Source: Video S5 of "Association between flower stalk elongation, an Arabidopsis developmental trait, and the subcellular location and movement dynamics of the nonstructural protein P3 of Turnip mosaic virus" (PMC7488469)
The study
Two virus strains, UK 1 and JPN 1, affect Arabidopsis development differently. The authors express GFP-tagged P3 from each strain, and mutants of it, in Nicotiana benthamiana leaves by agroinfiltration, and compare where the protein is and how it behaves over time.

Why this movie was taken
To view P3 in living leaf epidermal cells. It most likely shows wild-type P3 of strain UK 1 fused to GFP at its C-terminus, 1 day after agroinfiltration, without drug treatment. Green is P3-GFP, a protein previously described as associated with the endoplasmic reticulum. The faint red is not explained for this movie; chlorophyll autofluorescence is possible. Single panel, confocal microscope, 30 frames; frame interval not stated. Scale bar 20 µm.

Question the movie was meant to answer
How is the P3-GFP signal distributed in the cells, and does it change position over time, and if so how?

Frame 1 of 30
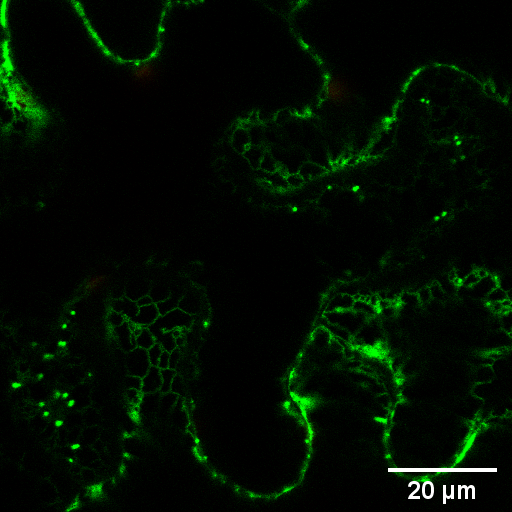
These are lobed epidermal pavement cells of a *N. benthamiana* leaf, in which a large central vacuole presses the cytoplasm into a thin layer under the wall. In that layer the endoplasmic reticulum forms a net of tubules and flat sheets; in plant cells generally, actin and myosin XI remodel this net and drive streaming that carries Golgi bodies and other organelles. Agroinfiltration makes the cells produce viral P3-GFP without the rest of the virus, so the movie asks where P3 settles and whether it travels with this machinery.

P3-GFP is already on ER-like membranes: it outlines polygons a few micrometres wide, joined at three-way junctions, in one lobe, and fills denser patches and strands along the cell margins. The thin lines following the lobes are probably this cortical layer seen edge-on. The open mesh suggests that P3 has not grossly collapsed the ER here.

P3-GFP also concentrates in bright bodies about 1 µm across, several in pairs, clustered where the surrounding network is faint. In tobacco etch virus, a related potyvirus, P3 inclusions associate with Golgi and travel on actin, so these may be similar, but without a Golgi marker they could also be ER-derived aggregates. One frame cannot show whether they move.

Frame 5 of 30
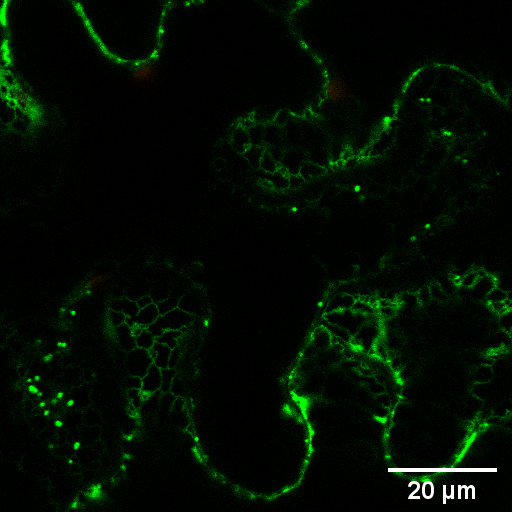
P3-GFP bodies now show that they can move, and in a selective way. One pair beside a faint cytoplasmic strand travels about 4 to 6 µm in a single direction along it. Its members first close to about 1 µm, swing round each other and then separate to about 3.5 µm, so they are separate bodies rather than one fixed double structure. Most other bodies hardly shift, which rules out movement of the whole leaf, though one bright body in the body-rich cell moves about 3 µm to join its neighbours, and a cluster in the upper lobe of the strand's cell regroups by about 2 µm. Directed travel along a strand fits myosin-driven carriage on actin, or drag by streaming cytoplasm, and looks less like free diffusion. Without the frame interval, speed cannot separate these.

The ER-like network is also being remodelled. A dense P3-GFP patch at a cell margin thins as signal extends along a strand to the opposite mesh, probably membrane or cytoplasm flowing into that strand. Elsewhere many polygons persist with small tubule changes, so P3-labelled membrane remains a dynamic network. The bodies' Golgi or ER identity stays open.

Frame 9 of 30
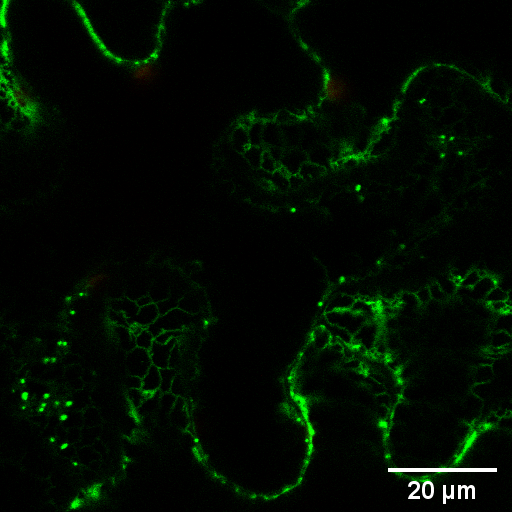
P3-GFP bodies are using the same faint strand as a shared track. The pair followed earlier continues toward the cell corner, its members covering about 6 and 8 µm, and a third body ahead of them, dim and almost still at first, brightens into focus and runs about 3.5 µm to near the corner. The leading member of the pair moves steadily, near 2 µm per frame, while its partner nearly stops at first and then catches up to that speed, so the gap between them widens to about 5 µm. A pause while a neighbour keeps moving could mean that bodies engage myosin on actin individually. It does not exclude streaming: in *N. benthamiana* leaves, inert inclusions of similar size that lack plant motor binding move like organelles, and many organelles stay nearly immobile until they enter a stream (PMC4591342).

Clustered bodies in the other cells shuffle over a few micrometres without leaving, and a body at the margin near the strand's end stays put, so transport remains local and intermittent.

The ER-like mesh keeps most polygons, but P3-GFP-labelled patches change shape, spreading out at one margin and compacting at another.

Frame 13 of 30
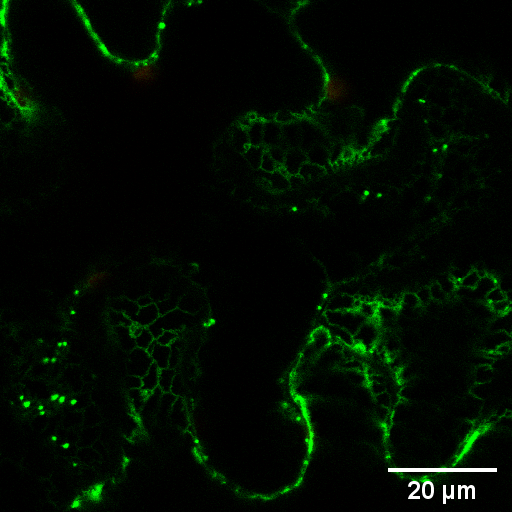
P3-GFP bodies now leave one part of the cell as others stop in another. In the upper lobe, a body breaks out of a loose cluster and runs about 8.5 µm down a feeder path toward the shared strand, near 2 µm per frame, and a second follows it. Because the cluster and the strand are joined by this traffic, they belong to one cytoplasm, and the strand is probably one branch of a longer transport route.

At the other end, the body that was nearing the corner rounds it at about 2 µm per frame, slows sharply and parks roughly 2 to 2.5 µm from the resident body. On the strand behind it, the leader of the former pair dims as its follower advances; two bodies then lie within 1 µm, and first one and then both are lost from view, probably by leaving the focal plane. Steady runs and abrupt stops fit intermittent attachment to motors, tethering to ER or actin, or bodies entering and leaving local streams.

In the cell with many bodies, two pairs hold their positions while neighbours regroup, so even nearby bodies differ in mobility. The ER-like mesh keeps its polygons in the calm lobe. Beside the strand's end, a P3-labelled loop nearly closes and reopens, and one patch draws out into a strand.

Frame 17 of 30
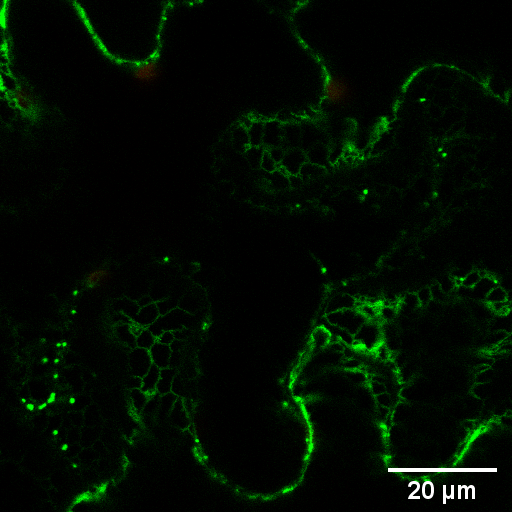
P3-GFP bodies that had parked at the cell corner set off again, so those stops were pauses rather than final docking. The two neighbours there leave in opposite directions: one hardly moves at first, then speeds up to about 1.7 µm per frame back out along the faint strand, while the other slides slowly down the margin and fades from view, after their gap has widened from about 2.5 to 5 µm. Meanwhile a third body appears on another thin strand and runs toward the corner.

The outbound body is heading into traffic. At least three bodies are coming down the feeder path from the upper lobe: the one that left first keeps near 2 µm per frame, dimming as it goes, a second slows to about 1 µm per frame, and a brighter one behind moves about 8 µm. Opposite and individually timed movements argue against one shared stream. They fit motors on differently oriented actin, but adjacent counter-flows would do as well.

Elsewhere, one member of a pair drifts off and fades while its partner stays. In the body-rich cell, several bodies line up in a curved chain, perhaps along a common cable or membrane edge, beside pairs that hold position.

The ER-like mesh keeps most polygons in the calm lobe, while P3-labelled patches spread and narrow along other margins.

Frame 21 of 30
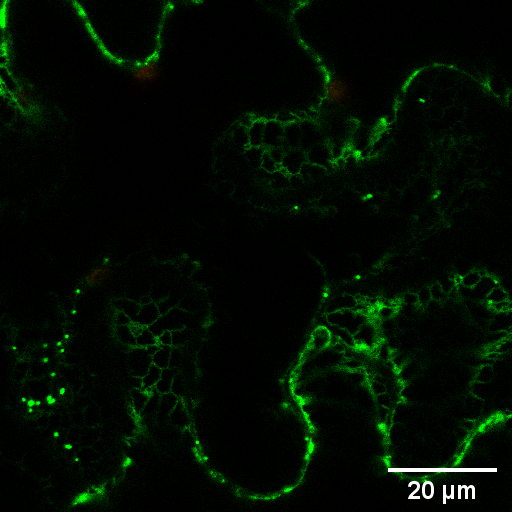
P3-GFP bodies now travel both ways along the faint strand that runs into the cell corner. The body that left the corner covers nearly 3 µm more, slowing to a near halt. The first body from the upper-lobe cluster comes the other way, brightens again, holds about 2 µm per frame and is lost from view about 6 µm short of it. That body has now covered roughly 22 µm since leaving the cluster without an evident pause, so some runs are long as well as steady. If both lie on one strand, a single uniform stream cannot explain this; motors on differently oriented actin filaments are a likely cause, though adjacent counter-flows remain possible. The body running in on the other thin strand peaks near 2.3 µm per frame, then stops at the margin.

On the feeder path of the same cell, a close pair travels about 8 µm behind a third body, becoming hard to resolve as two, while the body ahead slows and fades. A slower body nearby lingers before moving on. In the body-rich cell, the curved chain breaks into clumps, suggesting transient alignment rather than fusion.

In the calm lobe the ER-like polygons at the tip persist, but tubules across its middle begin to draw into a transverse band.

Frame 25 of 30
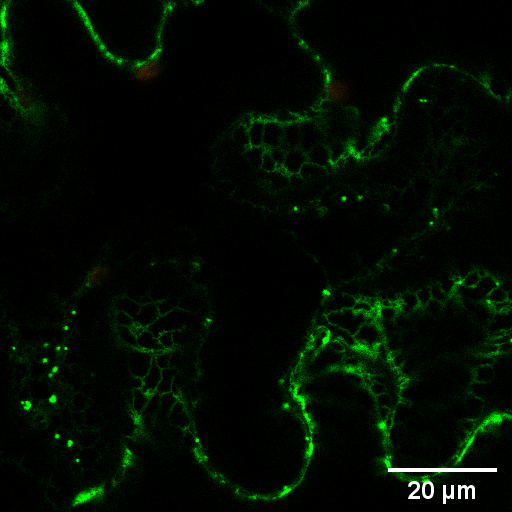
P3-GFP bodies now run mainly toward the cell corner along the faint strand. One covers about 1.5 to 2 µm per frame, and the two that had been barely separable on the feeder path follow it more slowly. They separate from about 1.6 to 2.6 µm, so they had not fused. The earlier outbound body creeps about 2 µm farther out against this traffic and is then lost from view, and the body at the corner stays parked. Opposed and unequal movement on neighbouring stretches makes one uniform stream unlikely; myosin on actin, acting directly or through local flows, remains the likeliest driver.

Near the upper margin of the same cell, another touching pair comes apart: one member stays, the other drifts away and dims, and a newcomer approaches from the opposite side to about 3 µm. The body-rich cell's clumps compact into tighter groups, perhaps by tethering.

At the corner cell's margin, a bright body appears at the head of the P3-labelled loop, holds still for three frames and then starts down one side as the loop narrows. In the calm lobe, polygons at the tip and base persist, but the middle is rebuilt: tubules gather into a band across the lobe, showing that even the quieter ER-like network can reorganize.

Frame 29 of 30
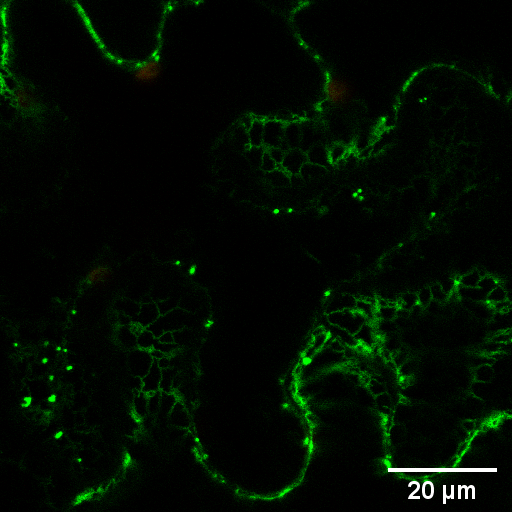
P3-GFP bodies on the same strand now separate by behaviour. Two neighbours start less than 3 µm apart; one stays almost fixed while the other pauses, then runs toward the cell corner at about 2 to 2.5 µm per frame. The body ahead also advances, then is lost from view on the same stretch where earlier travellers vanished, so the strand probably dips out of focus there rather than the bodies dissolving. The one at the corner remains parked. A stationary neighbour on an active track fits individual engagement with myosin on actin and tethering of the stalled body, though a body lying beside the stream would look the same.

At the corner cell's loop, the bright body slides about 5 µm down one side, slowing from 2 to under 1 µm per frame, while the loop itself stays in place, so the body moves along it.

Bodies also congregate: three gather within about 1.5 µm near the upper margin of the strand's cell, and two in the body-rich cell become unresolvable. Earlier separations mean this need not be fusion. The ER-like mesh rearranges locally but persists, so P3 marks both a dynamic network and mobile bodies of unproven identity.

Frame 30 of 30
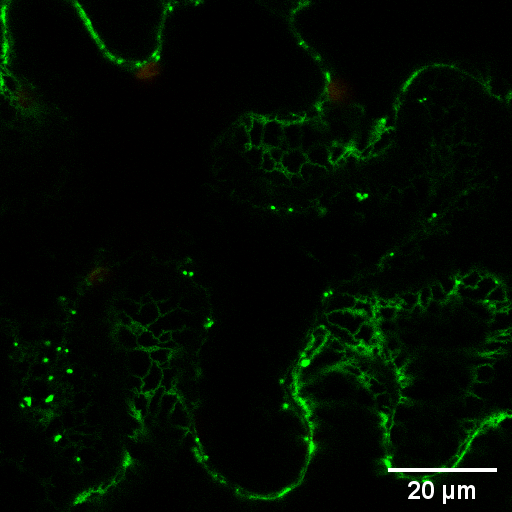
P3-GFP bodies end the movie still in mixed states. On the shared strand, one runs about 2.5 µm farther toward the cell corner while its neighbour stays fixed, and the body in the loop creeps only about 0.5 µm, continuing to slow. At the corner, the parked signal now resolves into two bodies about 1 µm apart. The second may be one lost from view earlier on the strand, or it may have been there unresolved.

Gathering also remains loose: the trio turns and shifts yet stays three distinct bodies, a nearby pair spreads from about 2.5 to 3.3 µm, and near another lobe's tip one body closes on another without merging. These fit tethering or crowding better than fusion.

ER-like tubules rearrange locally while most polygons persist. Overall, P3 occupies a dynamic network and bodies moving intermittently along shared paths, probably powered by myosin on actin. Inhibiting actin or myosin would test that dependence, but not whether the motors carry the bodies or a stream does, since streaming also depends on myosin; an inert flow tracer would be needed, with Golgi and ER markers for the bodies' identity.

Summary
In these *N. benthamiana* epidermal cells, P3-GFP labels two systems in the thin cytoplasm around the vacuole: an ER-like network and mobile bodies just under 1 µm across. Both are present at frame 1. With no frame interval given, times are frame numbers.

By frame 5 a pair of bodies moves along a faint strand. By frame 9 three have used it, the pair's leader covering about 2 µm per frame. From frame 9 bodies also leave a cluster in the cell's upper lobe and descend a feeder path into this strand; one covers about 22 µm by frame 20 at a steady 2 µm per frame. Around frame 13 bodies stop near the corner, and by 17 the two there have left in opposite directions. Traffic runs both ways by 21 and mainly toward the corner by 25. At 29–30 one body runs past a stationary neighbour. Such stop-and-go probably depends on myosin and actin, either carrying bodies directly or driving local streams that carry them.

In the body-rich cell, bodies form a curved chain at 17, break into clumps by 21 and pack tightly by 25–30. The network persists but is rebuilt in places: in the calm lobe, polygons at the tip last while the middle draws into a transverse band at about 19–25.

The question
P3-GFP is distributed between a polygonal, ER-like cortical network, denser material along cell margins, and discrete bodies (frames 1, 9 and 30). It does change position: bodies travel along shared strands, pause, restart, move in both directions and gather, while others barely move (frames 5–9, 9–21 and 25–30). Network membrane also shifts locally.

The movie answers the descriptive question clearly, but the mechanism and compartment only partly. In this species, inert inclusions that lack plant motor binding move much like organelles, and many organelles are nearly immobile (PMC4591342), so stop-and-go alone cannot prove that P3 bodies carry motors. Another study finds that organelle types move largely independently, which fits motors on each organelle better than a general flow (PMC13680970). The movie gives no absolute speeds, no actin, ER or Golgi marker and no inhibitor treatment. Several bodies vanish on the same stretch of strand, probably where it leaves the focal plane. It also cannot show how strain UK 1 P3 differs from JPN 1 P3.

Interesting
First, some bodies stay put while others travel. One close pair in the upper lobe of the strand's cell keeps its site through all 30 frames, one member almost fixed while the other turns about it. It may be tethered, perhaps to ER or at an ER exit site. The immobility is clear; the tether is a guess. Co-imaging Golgi, exit-site and actin markers, then applying latrunculin B, would test it.

Second, clustering looks reversible. The chain at frame 17 breaks up, and a pair that becomes barely resolvable at 19–21 separates again by 25, yet the late clumps are tighter. This could be crowding on a common cable or early inclusion formation. I am moderately confident that it is not routine fusion. Longer, faster imaging with photoconvertible P3 would show whether bodies exchange contents.

Third, bodies are most numerous where the mesh is faint, while the calm lobe has mesh and few bodies. P3 may partition differently with expression level or cell state. Confidence is low because focal depth could explain it; z-stacks with an independent ER marker would decide.

